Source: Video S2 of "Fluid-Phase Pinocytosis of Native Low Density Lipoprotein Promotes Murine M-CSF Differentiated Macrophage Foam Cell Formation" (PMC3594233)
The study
The authors grow macrophages from mouse bone marrow with the growth factor M-CSF for about a week, and use inhibitors and mutant mice to test how the cells take up native LDL and fluid. One route they follow is macropinocytosis, in which membrane ruffles fuse with the cell membrane to enclose fluid in large vacuoles (macropinosomes).

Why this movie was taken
It is the drug-treated half of a pair; Video S1 is the DMSO vehicle control. Wild-type macrophages were pretreated for 30 min with 5 µM GW2580, sold as an inhibitor of the M-CSF receptor tyrosine kinase, without serum or M-CSF. They then received fresh serum-free medium with M-CSF (50 ng/ml) and GW2580, and were filmed during this treatment. Single panel, time-lapse phase contrast, 20X objective, no fluorescent marker. One image every 10 s for 30 min (180 images; the file repeats some frames). No clock or scale bar in the frames. The movie was identified from file order and caption, as the frames carry no label.

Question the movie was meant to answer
With GW2580 present, what do the cell edges and the vacuoles inside the cells do during 30 min with M-CSF?

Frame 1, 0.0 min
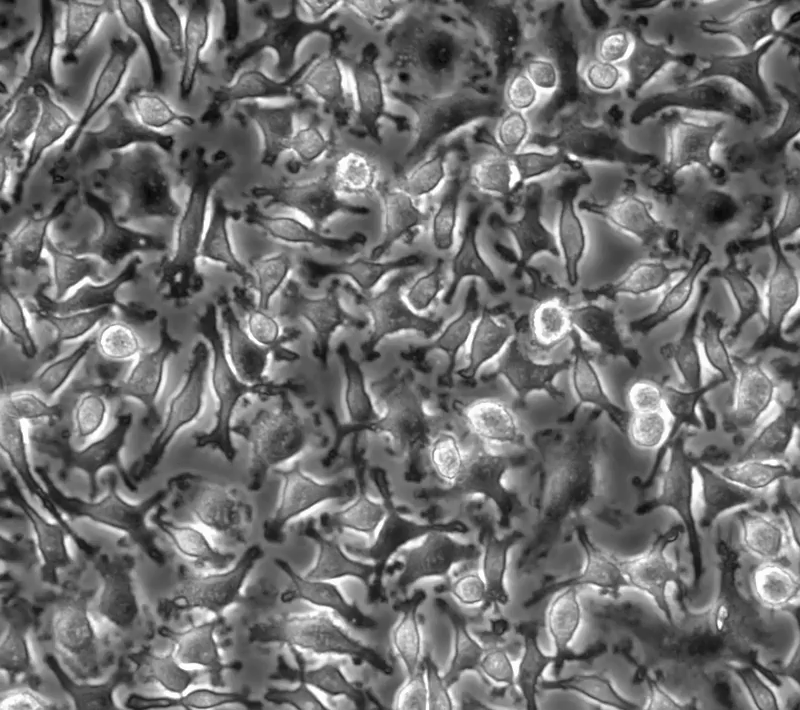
These are mouse bone-marrow macrophages, cells that continuously sample their surroundings. Normally M-CSF binds its receptor (CSF1R), whose kinase activity signals through PI3K and Rac-family GTPases to drive actin polymerisation under the membrane. The resulting ruffles can fold back and fuse, trapping medium and any dissolved LDL without needing an LDL receptor. The macropinosomes then move inward, shrink and deliver their contents to lysosomes. Here M-CSF is present but GW2580 should block the receptor kinase, so the movie tests whether ruffling and vacuole formation still depend on that signal, or whether another input sustains them.

At the start the macrophages are crowded but mostly attached and polarised. Many are spindle-shaped or branched, a few are spread very thin, and scattered bright, rounded cells are weakly attached, dividing or dying. Many processes end in dark, irregular tips, probably folded or ruffled membrane, so 30 min of pretreatment has not left every edge smooth. One elongated cell has a bright, vacuole-like spot among the dark folds at one end, possibly a macropinosome or just a gap between folds. Large vacuoles do not crowd most cell bodies. A still cannot show whether these edges are active, so motion is the next evidence needed.

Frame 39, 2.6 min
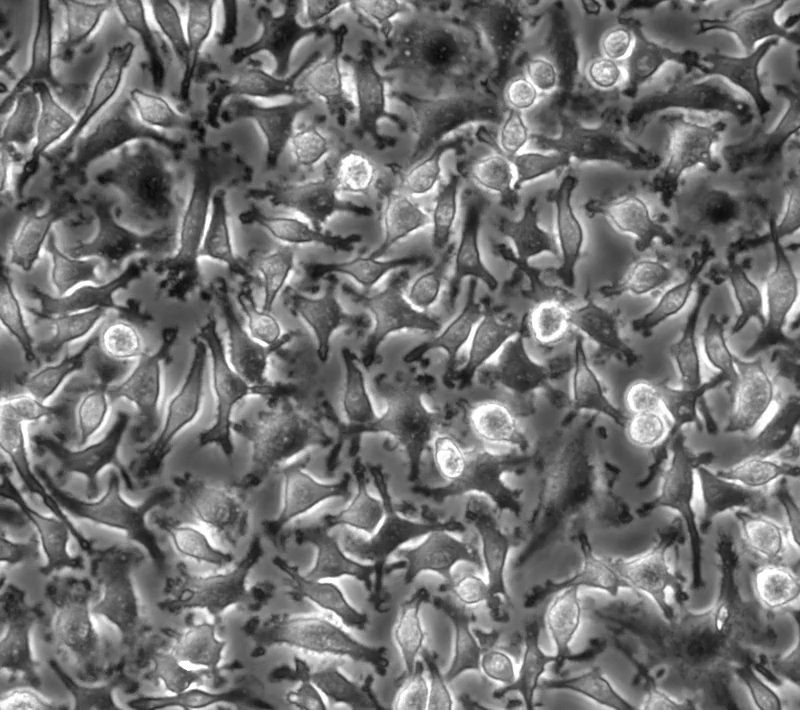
The macrophages are still ruffling despite GW2580. While most cell bodies stay put, the dark folds at their tips change shape within about half a minute, too fast for whole-cell migration and fitting continual actin assembly and collapse under the membrane. The elongated cell noted earlier shows this at both ends: at one, clustered folds give way to a broad, thin sheet by about 1.3 min, then new folds appear over and around it; at the other, folds keep rearranging.

The bright spot among those folds lasts over a minute, then fades by about 2.2 min without travelling inward as a round vacuole. That favours a gap or open cup that closed or relaxed, though a macropinosome hidden by folds cannot be excluded.

So blocking CSF1R has not stopped edge movement. Incomplete inhibition or adhesion and constitutive Rac/PI3K signalling could sustain it; only the DMSO movie can show whether it is weakened. Ruffling alone does not prove uptake, and I see no clear wave of new large vacuoles.

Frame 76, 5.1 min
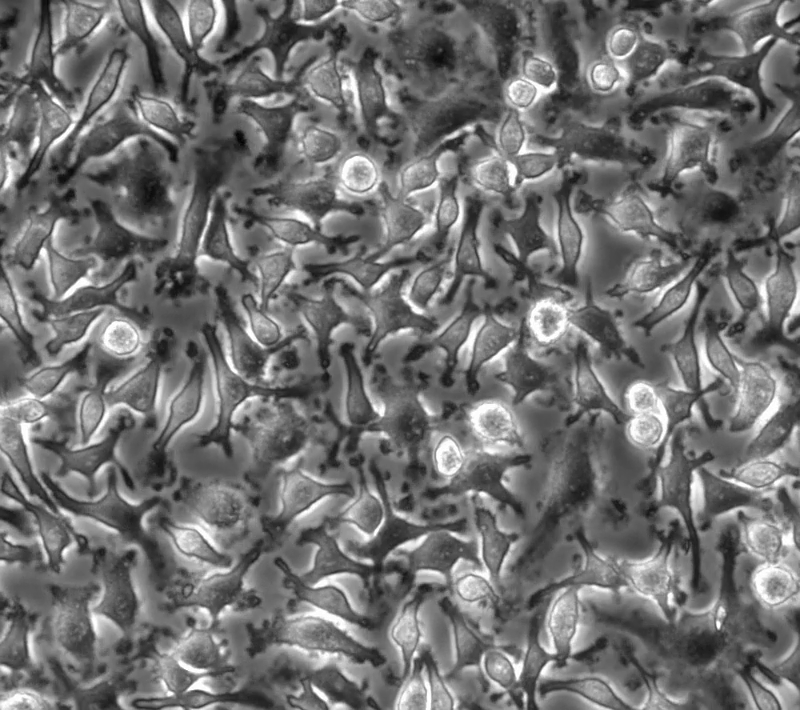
The macrophages keep ruffling in local, unsynchronised bursts, which suggests that each edge runs its own cycle of actin assembly and collapse. The elongated cell shows this within a single cell: one end stays packed with shifting folds, while the folds fringing the broad sheet at the other end subside, leaving mainly one compact dark fold at its side by 4.7–5.1 min. Its body hardly moves. Polarised Rac/PI3K activity and adhesion could keep the two ends different.

A process tip beside a bright, rounded cell is informative about uptake. It forms a small ring with a pale centre around 3.0 min, but by 3.4 min this has given way to a broad, irregular fold that keeps changing. The ring was therefore probably a curled ruffle or open cup that collapsed, although fusion hidden by the fold remains possible.

Similar rings now sit at a few other tips as candidate cups or new macropinosomes. Lasting round and moving inward would support sealing; I do not yet see vacuoles accumulating in cell bodies.

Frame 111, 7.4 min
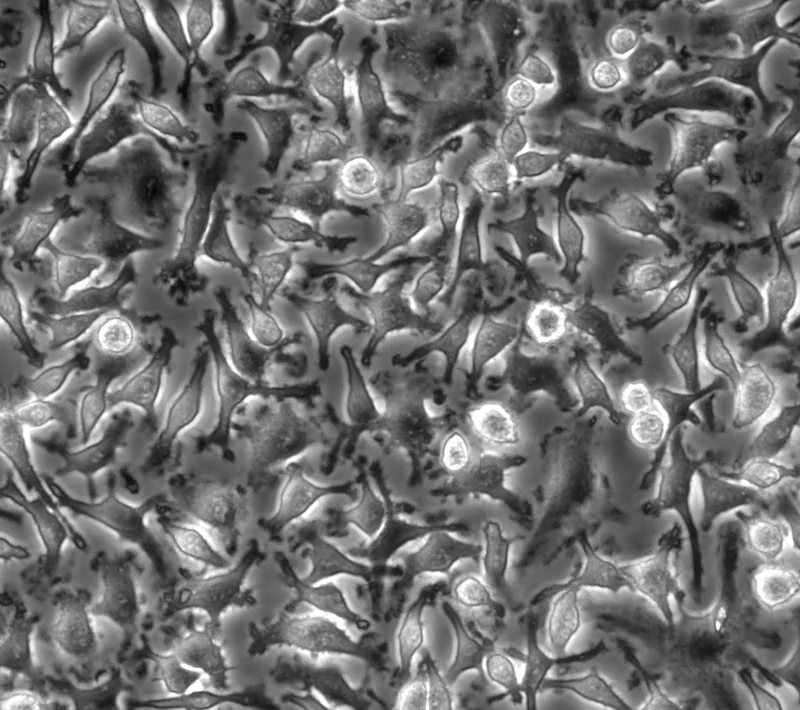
The macrophages continue to cycle between ruffling and quiet at individual tips, so with GW2580 present an edge can still restart actin assembly after a burst subsides. The process tip beside the bright, rounded cell shows one such cycle: its ring-like fold at 5.1 min breaks up by about 5.5-5.9 min, leaving only faint folds, then a branched dark fold appears at 6.6 min and thickens by 7.0 min. No round vacuole is seen moving inward from it, so that ring was more likely an open cup or curled ruffle than a stable macropinosome.

The packed end of the elongated cell, by contrast, keeps its rosette of folds throughout, suggesting persistent local Rac/PI3K activity, perhaps maintained by adhesion or residual CSF1R signalling. A few ring-like profiles remain at other tips, so some sealing is possible, but cell bodies still do not visibly fill with large vacuoles. Continued ruffling may therefore be poorly coupled to closure, though small or short-lived macropinosomes could be missed at this magnification.

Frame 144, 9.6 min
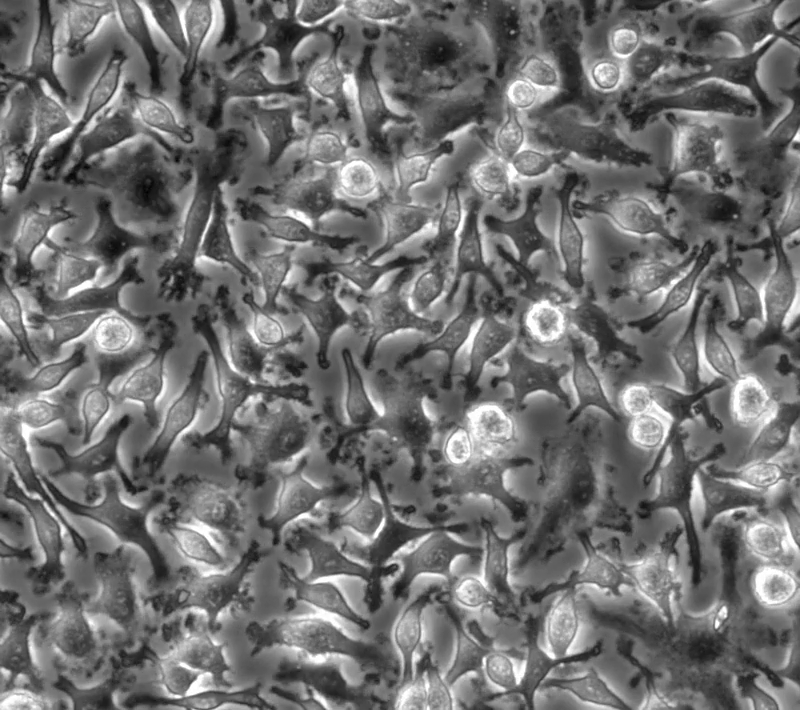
The macrophages still assemble and collapse ruffles, and the activity now includes edges of broad, thin cells as well as narrow process tips. Beside a bright, rounded cell, a large curled fold is clear at 7.8-8.2 min, then shrinks and breaks into irregular pieces by about 8.9 min, leaving no persistent round vacuole. Another tip shows a loop with a pale centre at 9.3 min that looks more like an open hook by 9.6 min. Both suggest membrane that curled without visibly sealing, though a small macropinosome could hide beneath the folds.

The elongated cell keeps its rosette, now splayed into finger-like folds, while dark folds build up again at its opposite end, so that end had paused rather than lost its ability to ruffle.

One oval cell becomes rounder and brighter over these two minutes, probably by retracting and loosening its adhesion; entry into mitosis or early death is also possible. Since most neighbours stay spread, this is not a general response.

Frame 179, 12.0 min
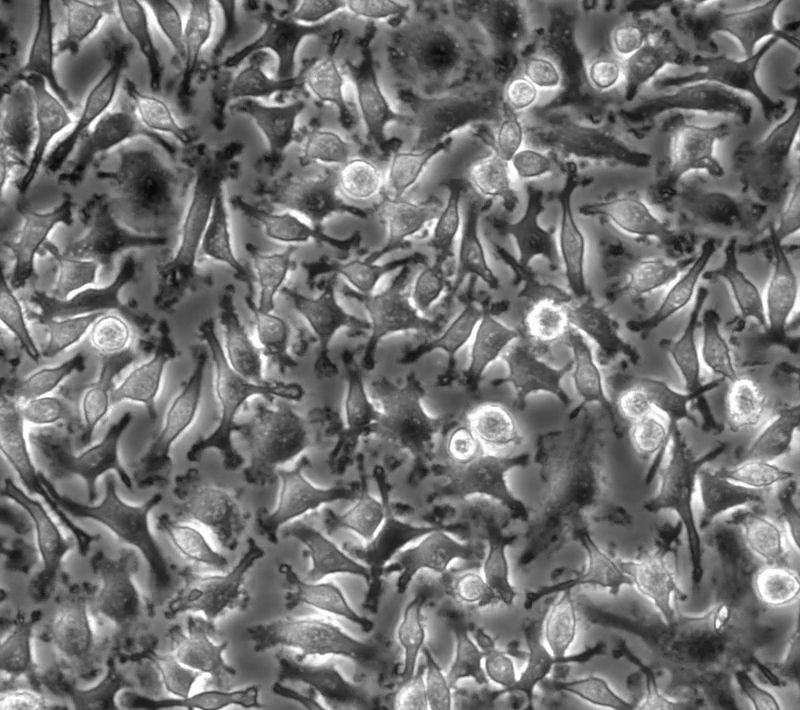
The macrophages keep remodelling their ruffles about as fast as before, with no sign that GW2580 is progressively shutting down the actin machinery. The elongated cell changes most: the broad dark sheet at one end persists to about 10.8 min, then by 11.2 min breaks into small separate folds, some ring-like, while the rosette at its other end narrows from splayed fingers into a compact cluster. Local actin disassembly and curling of the sheet probably explain this.

Beside the bright, rounded cell, a fold curls into a ring by 11.2 min but is in pieces by 11.6 min, again favouring a cup that failed to seal. Another process holds a pale-centred loop at its tip for over a minute; it is a better macropinosome candidate, but it has not moved inward. The neighbouring broad, thin cell opens a pale gap at its margin from 11.2 min, probably by local lamella retraction. I still see no build-up of large vacuoles in cell bodies.

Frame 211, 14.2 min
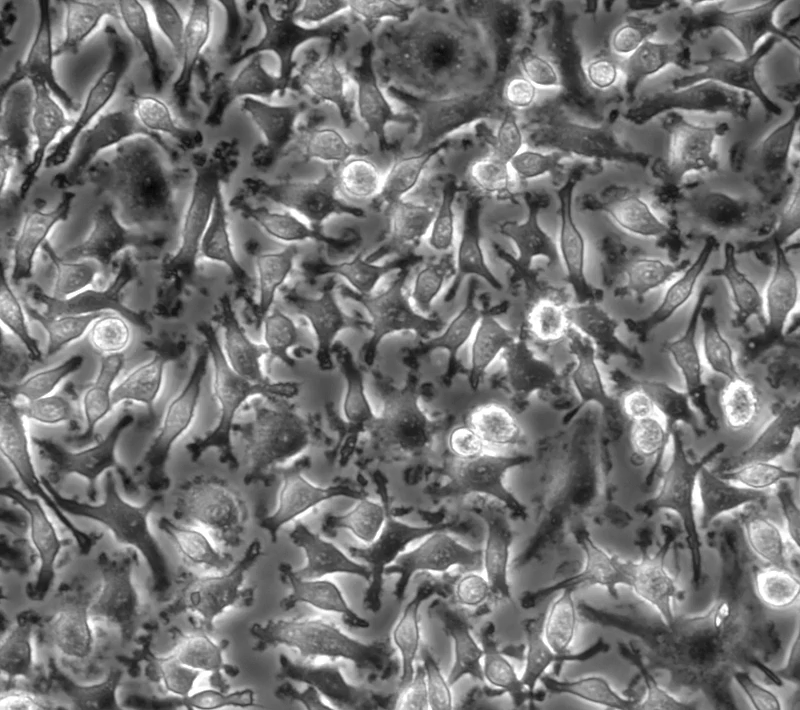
The macrophages are still turning ruffles over within tens of seconds, so at 14 min GW2580 has not stopped actin assembly at their edges. Two pale-centred tip loops now behave differently. The loop on the spindle-shaped cell beside the broad, thin cell collapses into irregular dark folds by about 12.2 min, and the same tip builds a new dark-rimmed ring by 14.2 min, so this tip probably makes repeated open cups or curled ruffles. The loop on a straight process survives through 14.2 min, although its outline turns jagged for a while around 13 min. It has not rounded up or moved inward, so it is more likely a flattened tip rimmed by folded membrane than a sealed macropinosome. A ring-like fold on a nearby tip is clear from about 12.3 to 13.1 min, then also merges into dark folds with no round vacuole seen leaving it.

The elongated cell also changes: the end that lost its sheet now carries a compact cluster of folds, while the rosette at its other end is drawn out into a narrower dark cluster. By contrast, a grainy, ruffled cell near the bright, rounded ones draws in and becomes more compact from about 13.8 min, probably by contraction or loosened adhesion. Large vacuoles are still not accumulating in cell bodies.

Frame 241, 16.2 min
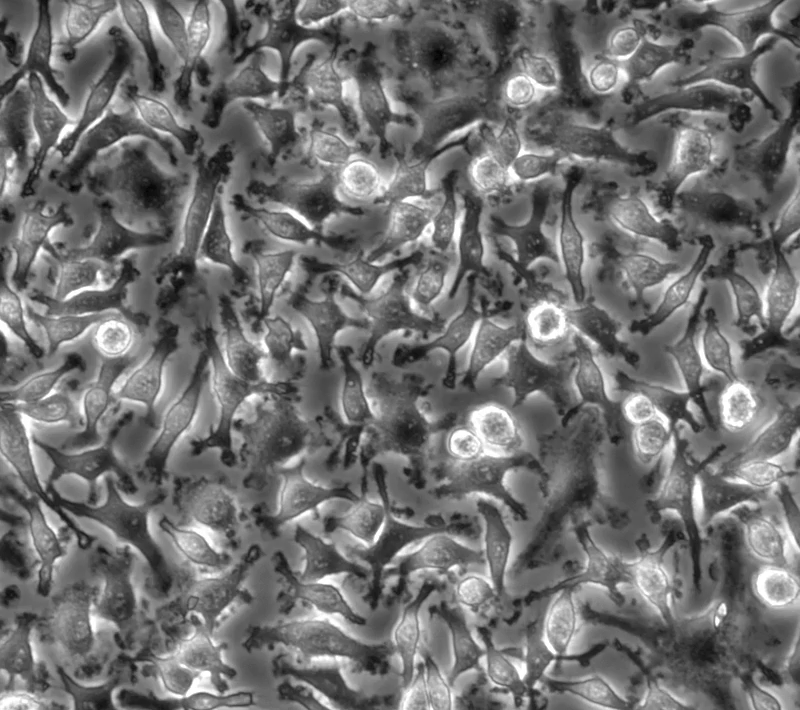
The macrophages are still shifting actin assembly from one edge to another. In the elongated cell, the cluster of folds that replaced the broad sheet shrinks to a narrow dark tip by 16.2 min. The end with the long-lived rosette does the opposite: its narrowed cluster opens into several dark folds beside a thin, grainy sheet from about 15.7 min. Its most persistent ruffling site is therefore starting to spread rather than quieten, perhaps because local Rac/PI3K signalling rises there as it falls at the other end. Elsewhere, a thick spindle-shaped cell builds a large cluster of curled folds at a previously simple tip from about 15.2-15.5 min, so new sites still form under GW2580.

A pale-centred ring at one process tip is clear at 15.2-15.5 min but breaks into folds by 15.8 min, most simply an open cup collapsing. Another tip holds a small loop for about a minute; it could be a macropinosome, but it has not moved inward.

One bright, ragged cell becomes smoother and rounder, probably by contracting and withdrawing its folds. Large vacuoles still do not accumulate in cell bodies.

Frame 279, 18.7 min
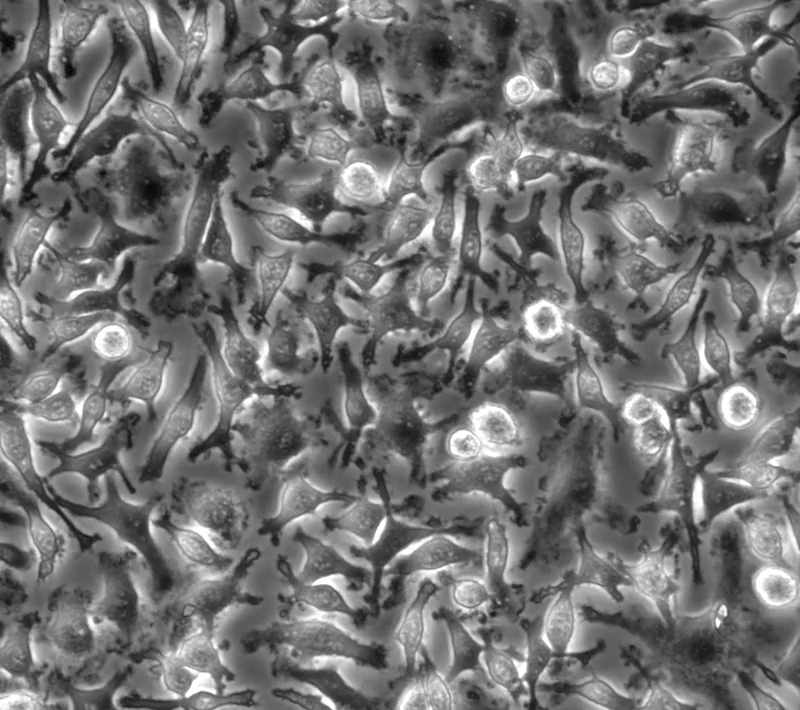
The macrophages keep redistributing actin assembly, and individual edges now move in opposite directions. In the elongated cell, the original rosette end finishes its change of form: the scattered folds beside the thin, grainy sheet reorganise between about 17.1 and 17.9 min into a compact, rounded fan with a dark, ruffled rim that is still there at 18.7 min. The ruffled area at that end more than triples between 16 and 17.5 min. A rosette of crowded folds can thus open into a single broad sheet, probably as actin growth spreads along the margin and finds new adhesion. The opposite end keeps a knobby cluster of folds.

A nearby process tip instead loses its dark folds and becomes a smooth, squared edge by 18.3 min, probably as local Rac/PI3K activity falls. Another small cell flattens into a thin, grainy-edged sheet, so adhesion and spreading also continue under GW2580.

A small ring at another tip near 17.1 min is lost by 17.5 min, again more like an open cup than a lasting macropinosome. I still see no build-up of large vacuoles in cell bodies, although small ones could escape detection.

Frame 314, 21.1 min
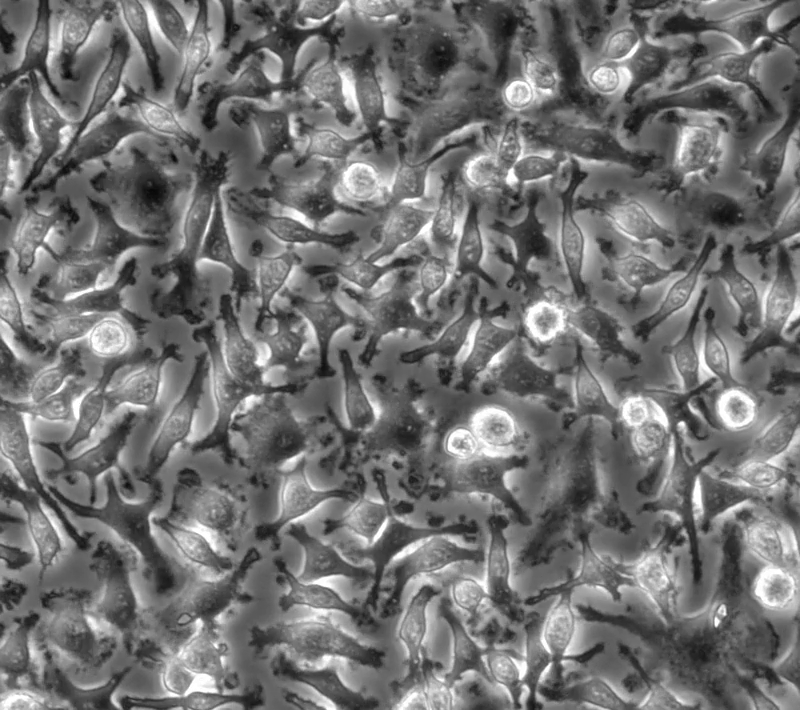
The macrophages are still switching edges between ruffling, extension and retraction, so actin turnover continues past 20 min with GW2580 and M-CSF. The fan of the elongated cell does not collapse but flattens: its rim breaks into scattered folds by about 19.6 min while the fan spreads into a broader, thinner sheet, and from about 20.0 to 20.7 min a nearly straight dark ruffle runs along the leading margin. The sheet begins to narrow by 21.1 min. Flat spreading followed by a new marginal ruffle suggests that lamella growth and ruffling alternate at one site. In a slender spindle cell, the hooked tip instead straightens, with a small pale sheet or loop beside it by 20.7-21.1 min, probably new membrane spreading.

The grainy, boxy cell starts with a knobby ring with a pale centre at one corner. From about 19.3 min it loses the pale centre and becomes spiky, and at 21.1 min only short, dark, irregular folds remain. This favours an open cup that collapsed over a sealed, inward-moving macropinosome. A ragged cell beside a rounded one becomes a clearer spindle shape, probably by drawing in its folds and re-extending.

Large vacuoles still do not visibly accumulate in cell bodies, although small macropinosomes could be missed.

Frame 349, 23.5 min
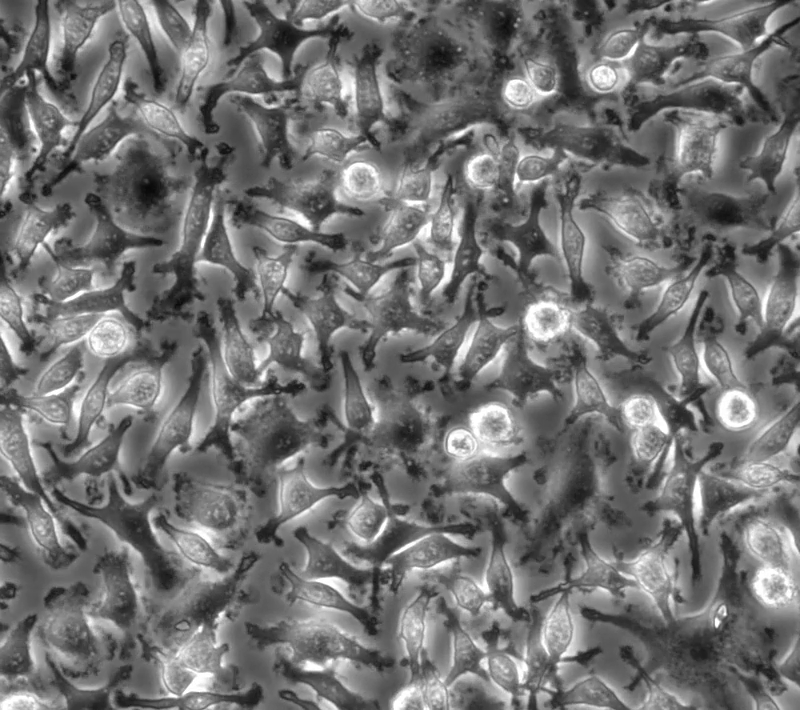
The macrophages can keep one site ruffling while its form changes, so GW2580 has not exhausted local actin assembly. In the elongated cell, the sheet that was narrowing at 21.1 min is swept into a dark, ruffled crescent by about 22.0 min. This holds until about 22.7 min, then breaks up and narrows by 23.5 min. The same end has carried folds without a clear pause, so signalling and adhesion there probably keep it primed for repeated Rac/PI3K-driven bursts. At the other end, the compact cluster splays into fingers from about 21.9 to 22.7 min, then regroups into fewer knobs, while the cell body barely moves.

A broad, grainy cell that began with a curled fold at one margin now has small ruffles around much of its edge, suggesting less polarised activity. Small rings appear at two process tips around 23.1-23.5 min. They could be open cups or new macropinosomes, but have not yet been followed long enough to show sealing. Large vacuoles still do not visibly accumulate in cell bodies.

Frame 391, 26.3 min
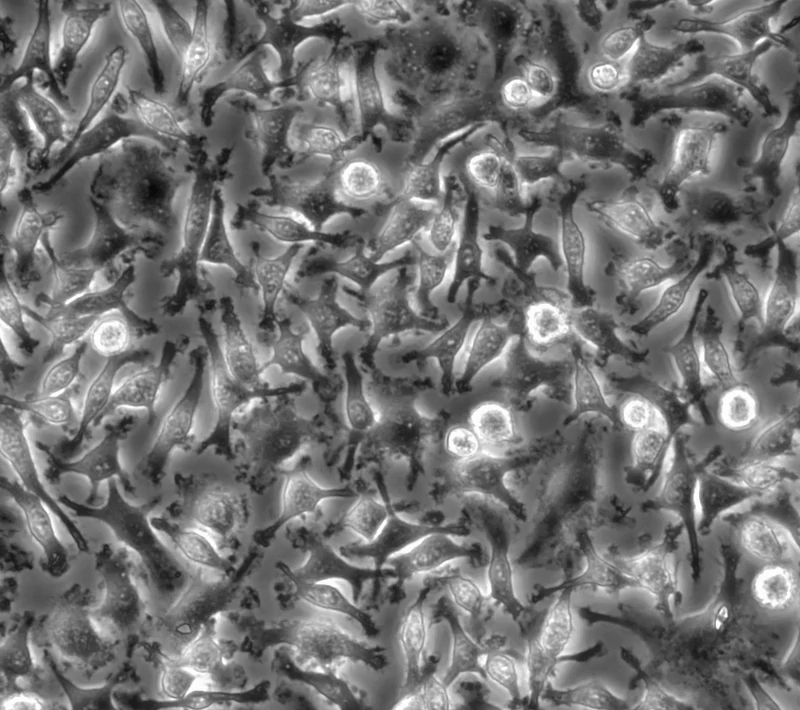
The macrophages are still ruffling under GW2580, and one of them now gives the first convincing macropinosome I can follow. At the margin of a broad, thin cell, next to the grainy, boxy cell, small dark folds curl around pale centres at about 24.5-24.8 min. Two pale centres appear to merge by about 25.5 min into one round, sharp-edged vacuole, which moves inward toward the dark cell centre by 26.3 min and keeps its shape after the folds have gone. Staying round without the ruffle and moving inward is what a sealed cup should do; an open cup would have relaxed. The boxy cell's dark tip also holds a small, round pale centre from about 23.8 min to the end of this interval. It outlasts the earlier rings and may be a sealed vacuole, though it stays among the folds.

Edges keep moving elsewhere. A very thin, flattened cell spreads a lobe from about 24.9 min, and by 25.8-26.3 min the new margin carries dark folds, probably by Rac-driven lamella growth followed by ruffling. In the elongated cell, the dark folds and a brief grainy sheet of 24.9 min shrink to a narrow tip by 26.3 min. Near a rounded cell, a process tip forms a grainy fan, then condenses into a dark finger.

Sealing is therefore possible despite the drug, by residual or CSF1R-independent signalling, but cell bodies still do not fill with large vacuoles.

